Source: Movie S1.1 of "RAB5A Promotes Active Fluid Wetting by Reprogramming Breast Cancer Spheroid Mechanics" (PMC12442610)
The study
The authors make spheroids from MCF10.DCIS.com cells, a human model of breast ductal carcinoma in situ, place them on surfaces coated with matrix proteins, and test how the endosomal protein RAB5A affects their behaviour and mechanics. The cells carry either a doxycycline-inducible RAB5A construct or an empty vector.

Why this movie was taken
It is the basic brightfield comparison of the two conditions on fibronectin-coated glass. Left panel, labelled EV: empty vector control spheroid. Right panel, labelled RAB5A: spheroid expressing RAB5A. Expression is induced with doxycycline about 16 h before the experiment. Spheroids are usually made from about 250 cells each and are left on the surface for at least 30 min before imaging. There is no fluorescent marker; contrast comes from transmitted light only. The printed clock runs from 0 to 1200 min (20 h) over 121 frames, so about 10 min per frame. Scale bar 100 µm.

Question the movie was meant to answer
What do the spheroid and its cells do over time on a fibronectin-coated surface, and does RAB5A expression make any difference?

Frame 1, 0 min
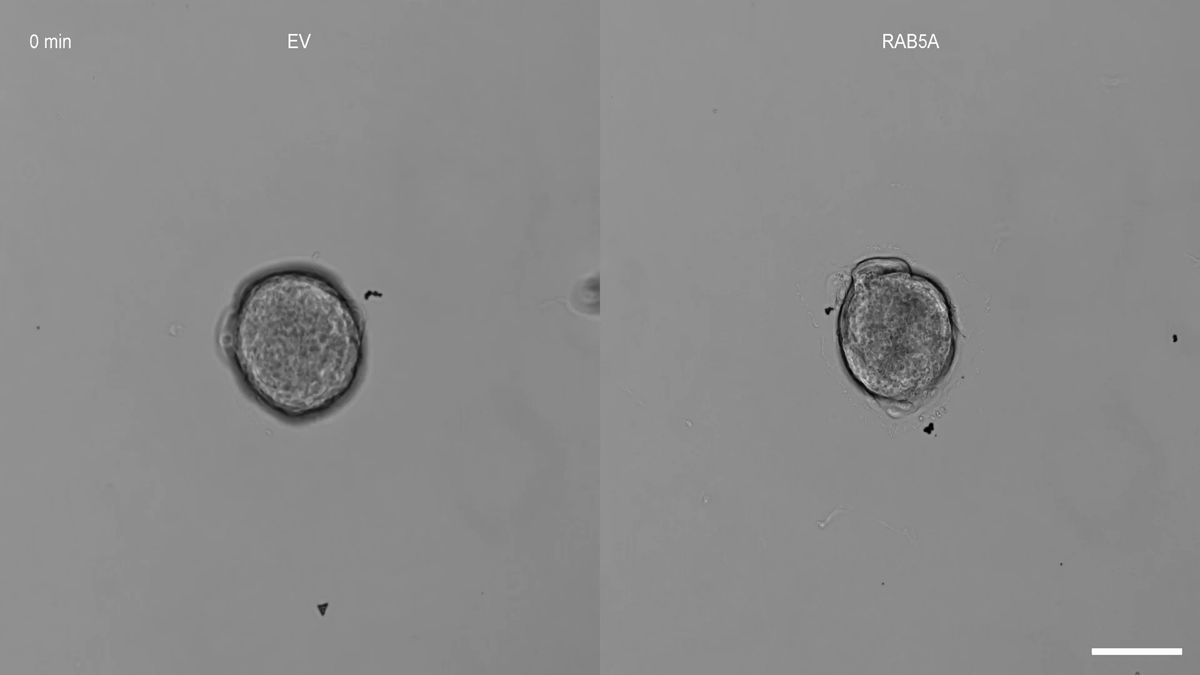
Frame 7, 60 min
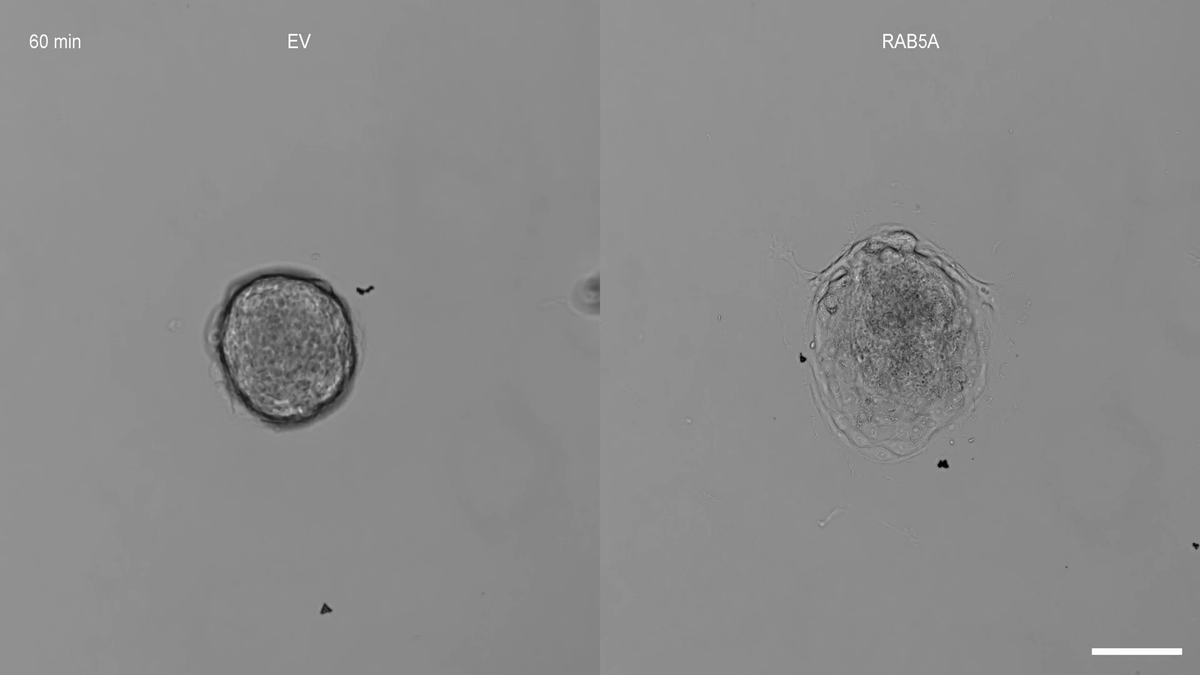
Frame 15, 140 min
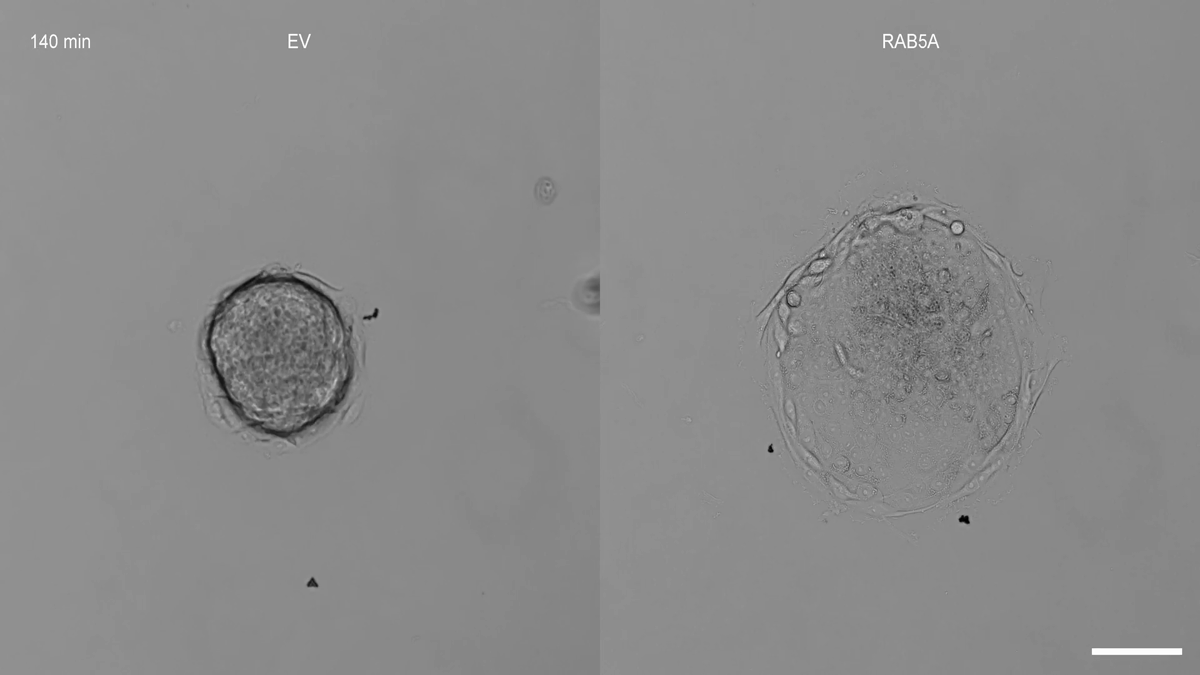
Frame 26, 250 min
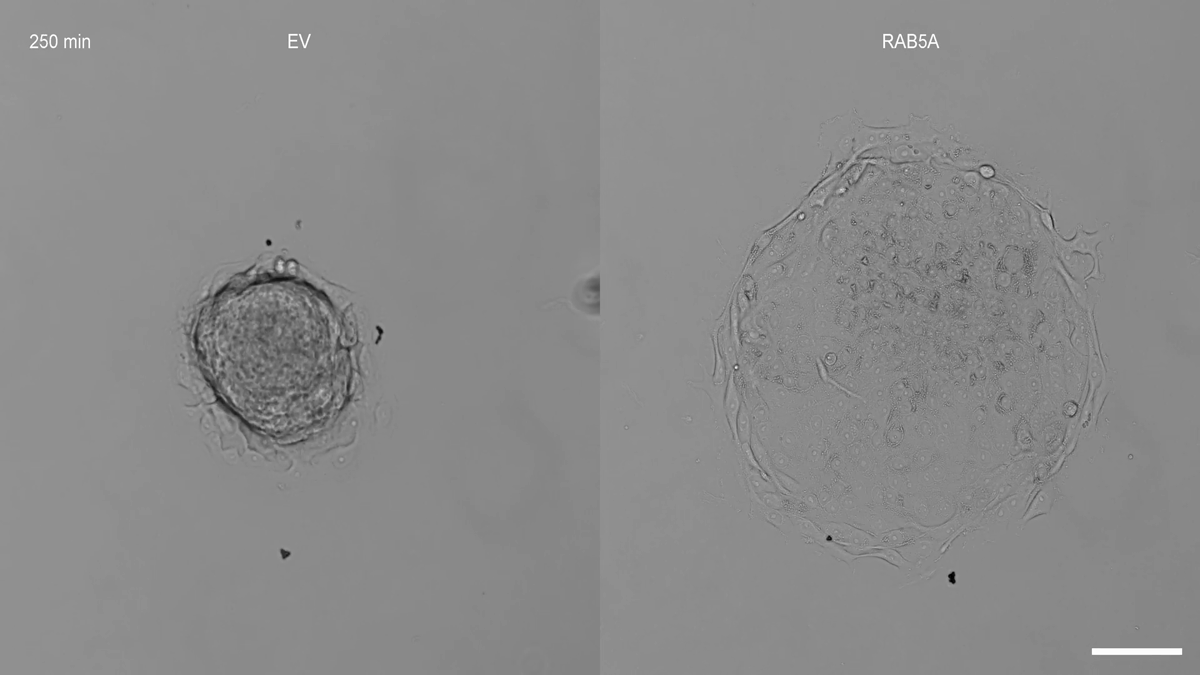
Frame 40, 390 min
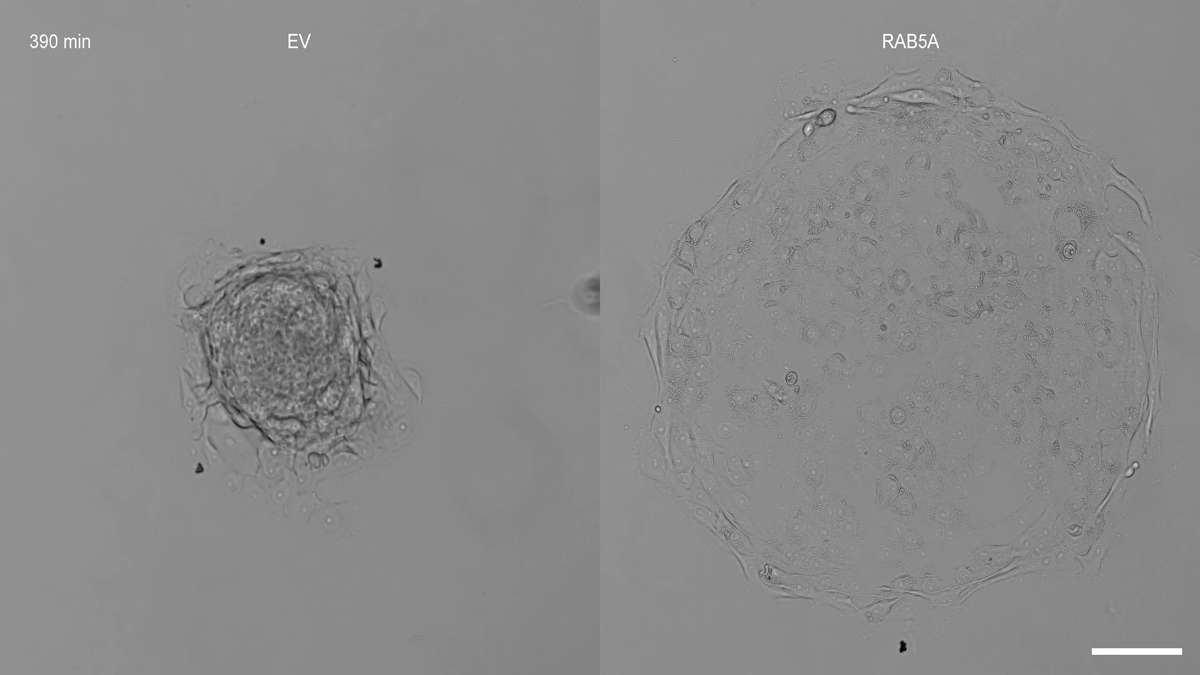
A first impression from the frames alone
The RAB5A margin advances at nearly constant speed straight through the loss of its core. Seen: from the footprints in the notes, half of the geometric-mean diameter is about 115 µm at 60 min, 160 at 140, 221 at 250 and 294 at 390. This gives about 0.57, 0.55 and 0.52 µm/min. Known: passive droplet wetting usually decelerates, and sheets fed from a reservoir might be expected to slow when it empties. Inference: the core disappears by about 250 min without a kink, so rim cell crawling, rather than supply from above or relaxation of surface tension, may set the pace. Core emptying could then be a consequence of rim traction rather than its cause.

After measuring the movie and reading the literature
Spreading tumour clump edge slows only gently
In one of three spreading RAB5A tumour clumps the edge moves outward at about half a micrometre per minute and slows by roughly a fifth to a quarter over six hours with no large lasting brake as its centre flattens, but a second clump on the same coating slows by about a third at about that stage, and what sets the pace was not tested.

The proposed cause, crawling rim cells setting the pace, could not be tested: the movies opened contain no perturbation of rim or core, and I did not measure the EV edge. The pattern it rests on appears in 1 of 3 spreading RAB5A spheroids.

In the main movie the edge advances at 0.51 µm/min between 60 and 390 min, and a straight line explains 99.8% of the variance. A slowing curve is still preferred, with the best break near 160 min; speed falls from about 0.6 to 0.48 at every threshold. No lasting slowing starts at 250 min, but the test recognised only an added slowdown of 0.25 µm/min, not 0.05-0.15. The slowest window, 0.415, is in fact 250-300 min, followed by 0.573, a dip I cannot separate from noise. The premise about timing is also loose: dense central texture peaks near 180 min and halves only by 360-390 min, and a granular core is visible at 250 min.

The other two do not repeat it. The second fibronectin spheroid slows by about a third at 220-230 min while its bright core area is falling, although that fall began earlier. On collagen the edge slows throughout. Laminin was not usable.

The flow pattern does not settle cause. The outer 40% of the radius moves about as fast as the rim before and after 250 min, as expected for pulling or pushing, and the flow estimate overstates expansion by 20-40%. A published study matched uniform monolayer velocity to pressure, and work on the same cell line proposed core dissolution as limiting in controls. For crawling: the speed resembles the size-independent 29.5 µm/h of MDCK sheets, and area grows 1.79-fold from 250 to 420 min, presumably by thinning (inference).

The source paper covers most of this. It shows this spheroid and cell speed near 30 µm/h, and describes a slow, steady decrease as it becomes a monolayer. Legends say Fig S1 plots wetting area with power-law fits, but I could not open Fig S1, and Fig 3 and Movies S1.3 and S1.4 were not viewed. My outlines give area exponents of 1.03, 1.04 and 0.94, the last on collagen, near its value of about 1. What may be left is a narrow point: linear radius fits better than linear area in 1 of 3, worse in 1, and ties in 1. This is an ordinary spreading curve, mostly already reported, whose mechanism needs perturbation and more replicates.

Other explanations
1. Rim traction alone sets the pace and core emptying follows (reader's reading): about 0.15. For: no large lasting brake in the main spheroid (1 of 3); MDCK edge speed independent of size. Against: S2.1 breaks and S2.2 slows; the core is not gone at 250 min; flow behind the rim is as fast as the rim, which fits pulling or pushing. Needed test, rim inhibition: not available. Blebbistatin lowers RAB5A V_RMS to about 15 µm/h but acts on rim and core alike.
2. Core softening or melting feeds the sheet and limits the pace: about 0.25. For: S2.1 break; core dissolution proposed as limiting in control spheroids of the same line; RAB5A core softening (Fig 5). Against: main spheroid continues at 0.47-0.48 after 250 min.
3. Droplet-like area-linear spreading (paper's beta about 1): about 0.05 as a literal law. Main: radius-linear better (rms 1.9 v 3.6 µm, dAIC 39). S2.1: area-linear better (dAIC 44). S2.2: tie.
4. Artefact of threshold, label or field edge: unlikely; three thresholds agree in the main movie, label and bar masked, border frames removed. Threshold robustness was not repeated for S2.1 and S2.2, whose contours include halo and protrusions, partly removed by opening.

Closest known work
Nearest: PMC12442610 (source, opened at passages and figures): same spheroid, same speed, slow decline at the 3D-to-2D change, area exponent about 1. Left as new: a frame-by-frame edge radius and a break test at core flattening, in 3 spheroids with mixed results, and only if Fig S1 does not already show it.
PMC7498264 (opened at passages): MDCK sheets, constant size-independent edge speed about 29.5 µm/h after an overshoot of almost 30%; same speed, but 2D sheets with no 3D reservoir.
PMC11908352 (preprint, opened at passages): MCF10 DCIS.com spheroids, IRSp53 knockdown; area growth fitted as linear, radial velocity peaks near the boundary, core dissolution proposed as limiting in controls; different gene, opposite emphasis to the reader.
PMC11285874 (opened at passages): aggregates spread until depleted; nearly uniform monolayer velocity matched to a Laplace-pressure estimate; different cells and gels; uniform speed does not argue against pressure.
PMC5990758 (search result only): migration without proliferation.

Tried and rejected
First segmentation, contour too far out and caught the label; replaced. Strict constant speed: quadratic preferred in all 3 spheroids. Lasting break at 250 min: not supported in the main movie, small breaks undetectable, short dip at 250-300 min noted. Area-linear growth: worse in main, better in S2.1, tie in S2.2. Integrated darkness as a core index: rose as the footprint grew, replaced by fine-texture area. Flow profile as a push-or-pull test: does not discriminate. Laminin as negative control: aggregates merged, radius not used. Not run: EV edge speed, rim or core perturbation, height.

